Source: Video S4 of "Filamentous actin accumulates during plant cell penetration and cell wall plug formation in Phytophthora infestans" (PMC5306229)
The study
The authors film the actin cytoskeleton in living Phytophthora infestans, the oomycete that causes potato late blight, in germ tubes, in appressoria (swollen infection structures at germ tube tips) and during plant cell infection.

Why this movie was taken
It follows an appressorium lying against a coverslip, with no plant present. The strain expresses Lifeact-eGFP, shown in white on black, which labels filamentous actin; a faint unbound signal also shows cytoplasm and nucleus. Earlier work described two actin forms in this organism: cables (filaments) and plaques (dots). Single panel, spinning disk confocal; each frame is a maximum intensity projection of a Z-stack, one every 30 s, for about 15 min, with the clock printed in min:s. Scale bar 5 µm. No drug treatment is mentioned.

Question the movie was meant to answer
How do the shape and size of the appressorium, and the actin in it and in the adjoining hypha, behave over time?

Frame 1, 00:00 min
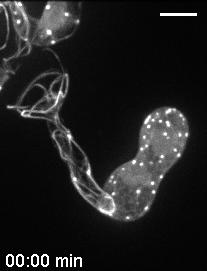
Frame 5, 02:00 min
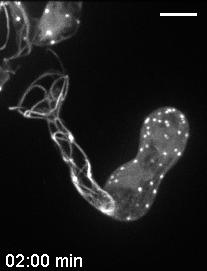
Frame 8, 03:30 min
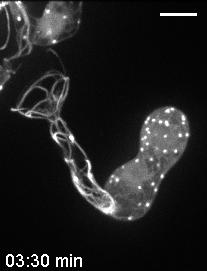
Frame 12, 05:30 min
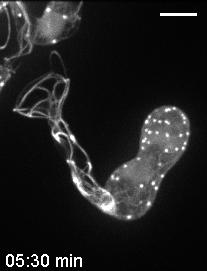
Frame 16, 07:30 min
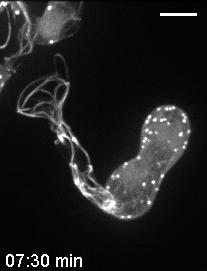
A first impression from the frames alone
Cable network retreats with a graded displacement, as if shortening toward a nearly fixed pole at the boundary. Seen: the far corner of the hyphal network moves roughly 3 µm toward the appressorium. By eye, the bright node in the upper germ tube moves about 2 µm along the tube, the lower wall node about 1 µm, and the boundary actin much less. The neighbouring hyphae and the appressorium hardly move. Inference: displacement that grows with distance from the boundary fits distributed shortening or protoplast withdrawal anchored at the boundary, not a sliding hypha or filament loss only at the far end. Cables near the far corner stay straight, as if under tension. Cytoplasm emptying forward is known for oomycete germ tubes. A boundary actin array acting as the anchor of a shortening network would be a new idea. The distances are estimates, and nodes are not fixed material marks.

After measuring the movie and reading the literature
Leftover actin mesh creeps toward the infection structure
In one germinated spore of the potato blight organism, the actin mesh left in the emptied tube and spore creeps up to about 2.5 µm toward the infection structure in 15 minutes, while the actin patch at its front end, where a cell-wall plug appears to be starting, stays almost still.

When a cyst of Phytophthora infestans germinates, cytoplasm moves toward the tip and the empty rear is sealed off by a cell-wall plug. Here the appressorium is full, while the tube behind it and a wider chamber (probably the cyst; inference) hold only a bare mesh of actin cables. The first reader saw the mesh retreat, with displacement growing away from a fixed pole at the boundary.

No test of cause was possible: there is no membrane or wall marker, inhibitor, osmotic change or laser cut. This is one network in one cell.

The retreat is real. All 7 of 7 tracked features behind the boundary moved toward the appressorium, the far corner by about 2.3 µm. The boundary actin shows only jitter. The appressorium and neighbours share about 0.5 µm of drift, too little to produce it. Rigid sliding is excluded, and because mid-tube nodes move, far-end depolymerisation alone is too.

The gradient is only partly right. Displacement rises from nothing below 4 µm to about 2-2.6 µm at 9 µm, with no clear rise beyond. It is not monotone, since features at 12-13 µm moved less than one at 9 µm. Nodes converge on the boundary, but fluorescence does not confirm compaction there: 3-6 µm gains a third, 6-9 µm loses 17%, and the first 9 µm together is unchanged, with saturation limiting the reading. The far end loses 31% and its outline roughly halves, so the rear also collapses.

Retreat of a basal network appears in 2 of 5 other movies. During plain retraction with no plug in view, persistent plaques move 2-2.8 µm along with the cables, so no visible anchor is needed. In the plug movie a far basal node approaches the actin ring by about 1.9 µm while a nearer one does not, but the ring itself moves and apical plaques move too, and the far node backs off about 0.6 µm around plug completion. A fixed boundary therefore holds in 1 of 2 cells. The one control germ tube shows almost no movement, apart from one low-correlation match.

The best reading is ordinary cytoplasm retraction carrying the remnant toward a boundary where a plug is starting. The source paper, the nearest one opened, describes the retraction, remnant cables and plug actin, and Fig. 4a shows a similar remnant in a still. What is left as new is only the displacement profile. Anchored contraction remains an untested possibility. Retraction septa in Ustilago are the nearest relative outside this organism.

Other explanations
1. Active shortening (actomyosin contraction) anchored at the plug actin: about 20%. For: straight far cables and a fixed end. Against: no clear extra shortening between 9 µm and the fork; MOESM2 moves with no anchor in view; no myosin or recoil test.
2. Passive deflation or osmotic collapse of the remnant, with membrane-wall tethers: about 13%. For: the far hull roughly halves and spikes and dots trail behind the corner. Against: it does not by itself give a one-way movement through the tube.
3. Cable turnover (far-end loss, assembly nearer the boundary) without transport: about 5%. For: far fluorescence falls 31%. Against: recognisable mid-tube nodes translate continuously.
4. Rigid drift, sliding hypha or focus change: under 2%. References move about 0.5 µm and displacement differs along one tube.

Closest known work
Nearest: PMC5306229 (opened; source): same retraction, remnant cables and plug actin. Left as new: only the displacement profile of the remnant in one cell. PMC3098242 (opened at passages; Ustilago maydis): retraction septa built with an actomyosin ring leave empty sections behind; passages read do not describe a remnant cable network drawn toward the septum. PMC6775453 (opened at passages; Phytophthora palmivora): nuclei move with cytoplasm or are rerouted; no actin cables imaged in the passages read. PMC4011870 (listing only; Neurospora crassa): a tangle of actin cables condenses into a septal ring; not an emptied remnant. PMC7284614 and PMC5853952 (listings only): Hechtian strands tether withdrawn plant protoplasts, similar to the trailing threads. Older oomycete work on cytoplasmic contraction is a lead from memory, not found in the open search.

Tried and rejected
Rigid drift (references). A gradient along the full length (no clear rise beyond about 9 µm). Compaction near the boundary as a fluorescence result: my first version leaned on the 3-6 µm zone, but the first 9 µm together is unchanged, so the claim is withdrawn. Dense window tracking as independent evidence (saw-tooth). Right mid node and trailing corner dot in a check jumped to other features and were dropped. Left-wall blobs taken as pinned wall marks move at a speed similar to the network (by eye). Window tracking in MOESM2 had low correlations (0.38-0.97), and other plaques there vanish, so only persistent plaques were used. MOESM1 and MOESM4 show no emptied network.

